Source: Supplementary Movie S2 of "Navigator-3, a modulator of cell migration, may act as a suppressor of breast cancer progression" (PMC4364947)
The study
The authors study Navigator-3 (NAV3), a protein whose gene is switched on by the growth factor EGF in human mammary cells and is altered in some tumours. They change NAV3 levels in cultured cells and examine cell migration, invasion and the microtubule cytoskeleton.

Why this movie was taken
It belongs to the experiments asking how NAV3 relates to microtubules inside living cells. Cells were made to express two fluorescent fusion proteins together: GFP-NAV3 (green) and mCherry-α-tubulin (red, labels microtubules). Overlap of the two appears yellow. It is a single panel showing part of a cell; the NAV3 is the introduced, tagged protein. The cell line for this movie is not stated in the available text. A clock is printed at top left: the 9 frames run from 0 to 32 s, which fits one frame every 4 s. No scale bar is visible.

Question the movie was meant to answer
Where is NAV3 in relation to the microtubules, and how does its distribution behave over time as the microtubules change?

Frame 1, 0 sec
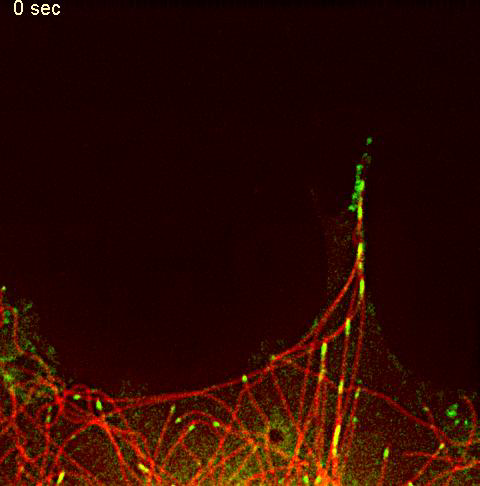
This is the margin of a cell that has drawn out one long, thin protrusion, with microtubules fanning through the cytoplasm, following the concave edges and converging into a tight bundle in the protrusion. Each microtubule is a polymer of α/β-tubulin whose plus end usually points outward, growing by adding GTP-tubulin and shrinking abruptly when that stabilising cap is lost. From other work, navigators belong to the plus-end tracking proteins, probably brought to growing ends by EB proteins through SxIP motifs (PMC9877351). The movie asks whether NAV3 behaves this way.

At this moment NAV3 is not coating the lattice evenly. It sits in short, bright caps at visible filament ends, as on the curved microtubules behind the concave edge, while most of each shaft carries little. The elongated patches along the protrusion's bundle are probably ends of separate microtubules staggered along a shared track, though crowding hides many of the ends. A fainter, diffuse NAV3 pool fills the cytoplasm.

NAV3 also forms clumps at the protrusion's tip, some beside the last stretch of tubulin and some beyond it, and near the cell margin well to the right of the protrusion and in the left corner of the cell. These could be membrane-, actin- or adhesion-associated NAV3, or aggregates from overexpression; in glioblastoma cells, tagged NAV3 was also seen with actin at the cell periphery (PMC11669409). One frame cannot show growth: if the caps mark growing ends, they should advance outward and vanish when an end stalls or shrinks.

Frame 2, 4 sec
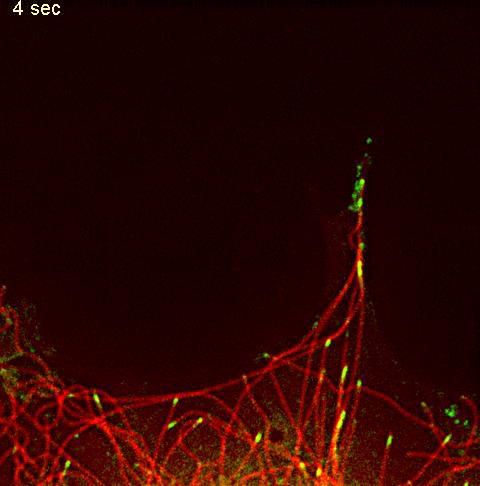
The microtubules are growing, and NAV3 rides on their advancing ends, as predicted for a plus-end tracking protein. The isolated microtubule to the right of the protrusion's bundle has lengthened toward the margin with its cap still at the tip. Caps on several bundle microtubules and behind the concave edge have also moved outward. Because the tubulin shaft extends with the cap, tip tracking fits better than cargo sliding along a finished filament. Probably NAV3 binds newly added lattice, via EB proteins, and is shed as that lattice ages, so the shaft behind stays nearly bare.

Not every end keeps its NAV3. The cap touching the concave edge has almost gone although its microtubule remains, so that end has probably stalled. A bright one just below the protrusion has faded to a trace, and its shaft now appears to stop short of where the cap had been, a first sign of shrinkage.

The diffuse NAV3 pool loses roughly half its signal while most caps stay bright; bleaching and a display cut-off for weak signal could explain this without NAV3 moving onto ends. The clumps at the protrusion's tip and right margin barely moved, so they are probably a separate NAV3 pool, not tracking ends.

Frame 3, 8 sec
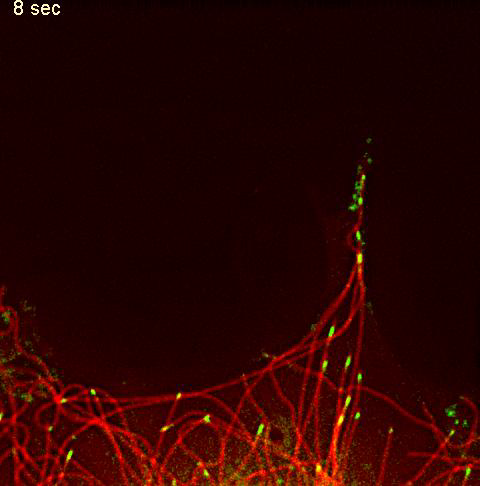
Most microtubules keep growing, and NAV3 behaves as a moving zone at each end. The paired caps entering the protrusion's base advanced by similar distances, leaving tubulin shaft with little NAV3 where they had been. This supports continual binding at new lattice and loss from older lattice. The long patch lower in the bundle has resolved into two caps, supporting the idea of staggered ends on a shared track. A faint cap beside it has brightened as it advanced, so the NAV3 load varies along one end's run.

One microtubule is already shrinking. The one just below the protrusion, whose NAV3 had faded, has lost its remaining outer stretch down to the place where another NAV3-capped end is now advancing on the same track. NAV3 loss followed by shortening fits an end that has lost its stabilising cap.

Growth need not point to the margin: behind the concave edge, one cap moved sideways along a curved microtubule. Two others nearby reached the edge bundle and became small dots. The isolated microtubule lost most of its cap although the cap advanced nearly as far as before, so a dim cap does not by itself mean a stopped end.

The margin clumps still hold position, though one compact spot near the protrusion's tip edged outward and may be a growing end among them.

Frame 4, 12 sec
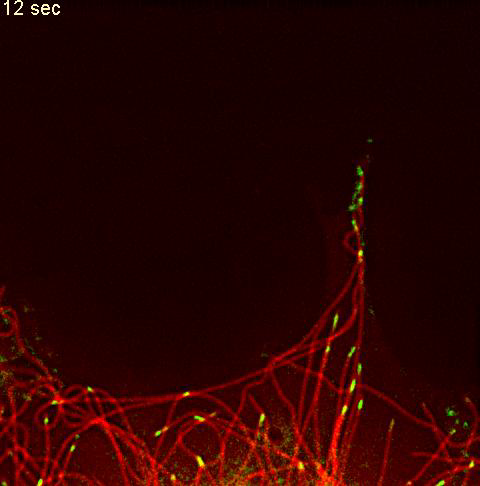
More microtubules now shrink while their neighbours keep growing. Behind the middle of the concave edge, a filament that reached the edge bundle has lost its outer stretch, and its new end carries no clear NAV3. This fits NAV3 needing freshly added lattice, which disappears when the stabilising cap is lost, although bending out of focus could also hide the end; a neighbour kinked at the same time. Tubulin in the neck of the protrusion also drops by about a quarter, so one of its supplying microtubules has probably gone too.

Growth continues with bright and dim caps alike: the edge dot nearer the protrusion has turned and advanced along the bundle toward it, and the isolated microtubule has lengthened again despite its dim cap. NAV3 brightness alone therefore does not report growth rate.

The bright cap on the arched microtubules has separated into two moving in opposite directions, so it was probably two growing ends crossing. At the protrusion's base, NAV3 caps all advance outward, some farther than others. Within the protrusion, a NAV3-capped end grows past a microtubule loop toward the tip clumps, advancing as far as typical caps in the cell body. The loop itself has widened, probably buckled by compression.

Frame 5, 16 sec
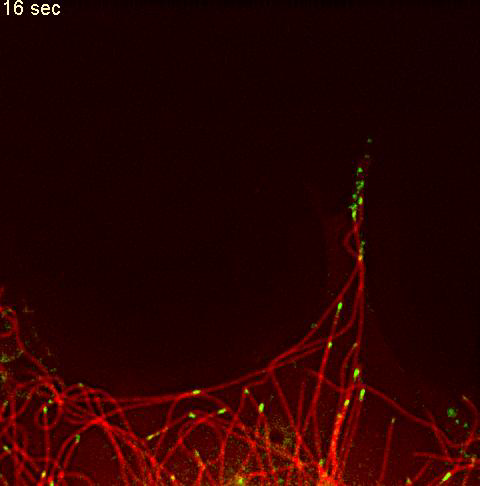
Three microtubules in the cell body are now clearly shortening, and none carries NAV3 at its retreating end. Behind the protrusion's base, the near-vertical one has lost its outer stretch toward the edge bundle, and the slanting one has pulled back from that bundle. The third is near the right margin: its NAV3-capped end had halted beside the stationary clumps, and it has now lost more than half of its visible length. All stay in focus below the new end, so depolymerisation fits better than drift out of the plane. This strengthens the idea that NAV3 needs a growing end. The longest losses exceed any neighbouring cap's advance, consistent with rapid shrinkage once the GTP-tubulin cap is gone.

Growth continues alongside. The leading cap at the base moved well ahead of its partner, while the bundle caps made smaller steps. One bundle cap vanished, and the isolated microtubule has nearly stopped, its NAV3 reduced to a dot. Conversely, a bare end behind the edge bundle gained a NAV3 spot as it extended slightly, probably by resuming growth, although a neighbouring microtubule's end arriving there could look similar.

In the protrusion, the strand that had reached farthest among the tip clumps has shortened, while the NAV3-capped end beside it keeps growing toward them.

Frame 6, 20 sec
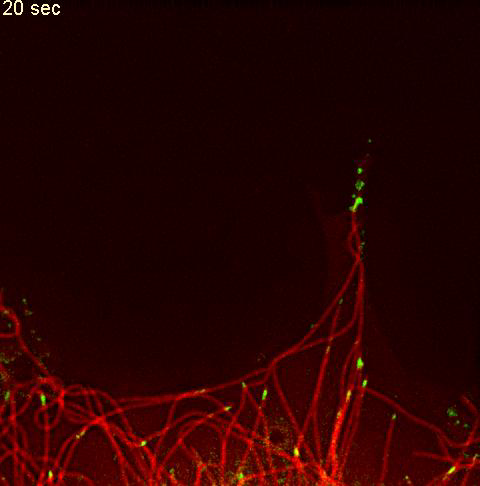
The two microtubules already shortening behind the protrusion's base have kept shrinking. The slanting one has lost its whole stretch up to the bundle, four to five times a typical growing end's advance in the same 4 s, and the near-vertical one's former path is empty. A bright NAV3 spot now sits low along that path, which could be a rescued end, but a neighbouring microtubule growing there would look the same.

Growth continues on the bundle at the base, where three NAV3-capped ends advanced, and on the microtubule behind the concave edge. By contrast, the leading cap at the base dimmed sharply after only a small advance toward the edge bundle, so that end has probably slowed on meeting it. Its shaft is still there, so NAV3 leaves within seconds, before any shrinkage is visible. Its partner also lost most of its NAV3 and has stalled or slipped back slightly.

In the protrusion, the buckled loop has narrowed, suggesting released compression. The NAV3-capped end that grew past the loop has reached the tip clumps, where its NAV3 joins a stationary spot to form a brighter patch. The neighbouring strand that shortened before is now gone from the stretch above the loop, leaving a single shaft there. Part of the tip pool is therefore NAV3 on an arriving end, among clumps that stay put.

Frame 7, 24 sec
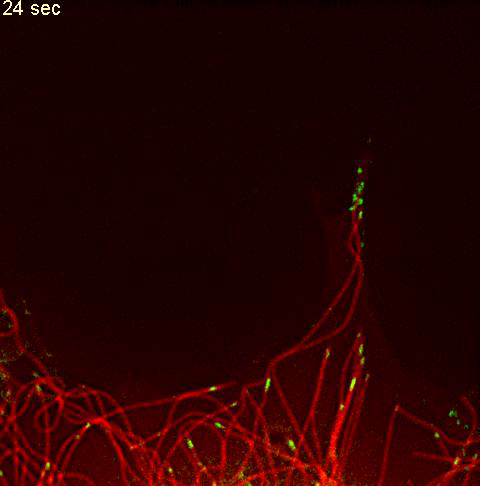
Several microtubules shorten at once, thinning the array that feeds the protrusion. The straight one rising from the bundle at its base has lost its stretch up to the convergence point, leaving two curved strands as the visible supply. The edge bundle has opened a gap ahead of a bare end. The long filament crossing to the right of the base has lost its inner stretch: it is the same microtubule whose slanting stretch went before, and its end has again retreated four to five times a typical cap's advance. Steady depolymerisation from one end explains that loss without severing, although severing cannot be excluded for the other gaps.

Growth continues beside the loss: within the edge bundle, a NAV3 cap advances toward the bare end, so each microtubule switches independently. Caps at the base also advance, and the isolated microtubule extends, its tip now meeting the retreating end of the long filament. The leading microtubule at the base, which had just lost its NAV3 near the edge bundle, has now lost its outer stretch. The end left there is its dimly NAV3-marked partner, which has not advanced and is probably paused.

Among the tip clumps, the end that grew in shows no clear further advance. A separate NAV3-capped end now appears just below them on the other side of the protrusion.

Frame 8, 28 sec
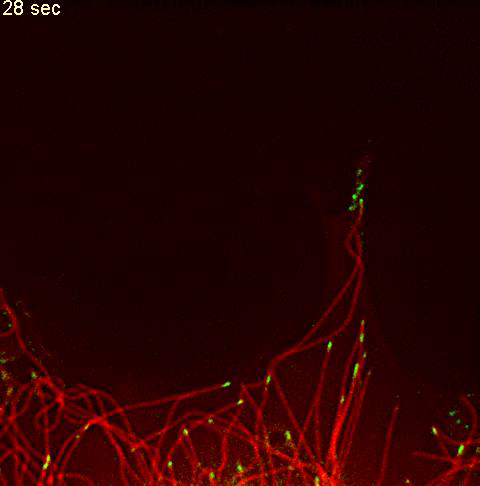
NAV3 and shrinkage now separate on one track. In the edge bundle, the bare end ahead of the NAV3 cap has shortened back past it, while the capped neighbour has grown beyond its own earlier position and is now the outermost end, its NAV3 bright at the very tip. Both share the same surroundings, so the difference probably lies in each end's own state, such as its GTP-tubulin cap.

To the right of the base, the long filament has lost the stretch leading to the isolated microtubule's tip, another retreat of about four times a typical cap's advance, so it is still depolymerising steadily. A NAV3-marked end of another microtubule there has advanced slightly. The isolated microtubule has paused, with almost no NAV3 left. On the base bundle the caps again move outward, and the microtubule to its left has lengthened a little with a brighter cap, so this end has resumed growth as NAV3 returned.

In the protrusion, one of the two strands above the loop has disappeared, so the microtubule that had reached the clumps has probably begun to shrink. The other has grown into the clumps with NAV3 at its end, advancing as far as typical caps elsewhere; most neighbouring clumps stay put.

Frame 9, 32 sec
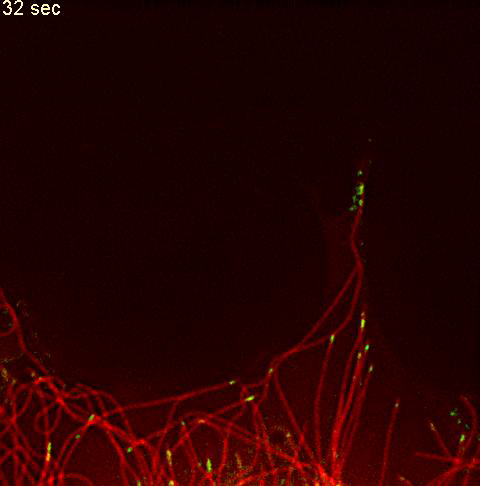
Growth and loss continue side by side, and NAV3 keeps moving with the growing ends. On the base bundle the caps advance outward by unequal steps. One of the longest comes with a marked loss of NAV3, while two smaller advances come with brighter caps, again showing that NAV3 load is not a speedometer. The microtubule to the bundle's left has reached the curved strand, and its cap has shrunk on contact, perhaps because growth is slowing there.

In the edge bundle, the NAV3-capped end creeps forward and dims, while the cap below it advances farther. The bend just ahead belongs to filaments rising from below. Near the right margin, the long filament has lost its curved remainder, while the straight microtubule beside it persists with NAV3 at its end.

In the protrusion, the tubulin shaft reaches farther into the clumps with bright NAV3 at its end, supporting real growth there. The loop has collapsed to one strand, and the tubulin along that stretch has fallen by about half while the neck below is unchanged. One of the loop's two microtubules has therefore most likely depolymerised back to the neck, leaving the other to straighten. Most clumps stay put, as does the margin cluster, consistent with a separate, non-tracking NAV3 pool.

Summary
The microtubules at this cell margin behave as independent polymers, some growing and others shrinking, and NAV3 marks growing ends. NAV3 starts in short caps (0 s), which then advance with the tubulin shaft while the lattice behind stays nearly bare (4–8 s). This fits continual binding to newly added lattice and loss as it ages, probably through EB proteins, which are not imaged here. One end can be followed throughout: it reaches the edge bundle at 8 s, turns along it by 12 s, and carries NAV3 until 32 s.

Shrinkage starts early: a microtubule below the protrusion loses its NAV3 by 4 s and its outer stretch by 8 s. More follow from 12 s, and the clearest retreating ends lack NAV3. One long filament crossing behind the protrusion's base shortens from 16 to 32 s, retreating four to five times as far per frame as a typical NAV3 cap advances. By 24 s, the array feeding the protrusion has thinned to two visible curved strands, probably through depolymerisation. Growth continues beside these losses, and by 32 s new NAV3-capped ends are moving back toward the protrusion. NAV3 clumps at its tip and near the right margin mostly stay in place.

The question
The movie answers the localisation question clearly: tagged NAV3 concentrates at growing microtubule ends. Frames 0–8 s show the caps advancing with tubulin, and 8–32 s show sustained tracking along the edge bundle. The response to microtubule change is also seen in several cases. Shortening ends are bare at 16–20 s; NAV3 fades at one leading end at 20 s, before its stretch is lost by 24 s; in the edge bundle a bare end shrinks past a growing, NAV3-capped neighbour (24–28 s); and a stalled end beside the base bundle brightens as it regrows (24–28 s). Crowding, 4 s sampling and strong fading of the NAV3 signal, probably bleaching, prevent exact timing or use of brightness as a measure of growth rate. With no GFP-only control or scale bar here, the movie cannot show whether NAV3 alters dynamics, needs EB proteins, or behaves this way at endogenous levels.

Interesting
NAV3 has a mostly stationary pool at the protrusion's tip and right margin. It may be held at membrane, actin or adhesions, or be overexpression aggregates. I am confident that it persists, but not of its identity. Growing ends pass among these clumps (to 20 s, and again 24–32 s), so the tip signal mixes both. Endogenously tagged NAV3 with membrane, actin and adhesion markers, photobleaching recovery and nocodazole would test this.

Meeting other microtubules or the margin may decide an end's fate. One end turned along the edge bundle and kept growing (8–32 s), another lost NAV3 near the curved strands and then its outer stretch (16–24 s), and a third halted beside the right-margin clumps and then collapsed (8–20 s). Encounter angle or resistance might matter; with so few cases, confidence is low. Faster imaging with an EB marker, scoring many encounters, would test it.

A microtubule loop in the protrusion widened, narrowed and collapsed to one strand (8–32 s). The collapse halved the tubulin there, so one microtubule most likely depolymerised (fairly confident); compression and release could explain the earlier shape changes (low confidence). Laser cutting and inhibition of motors or myosin would test the force.

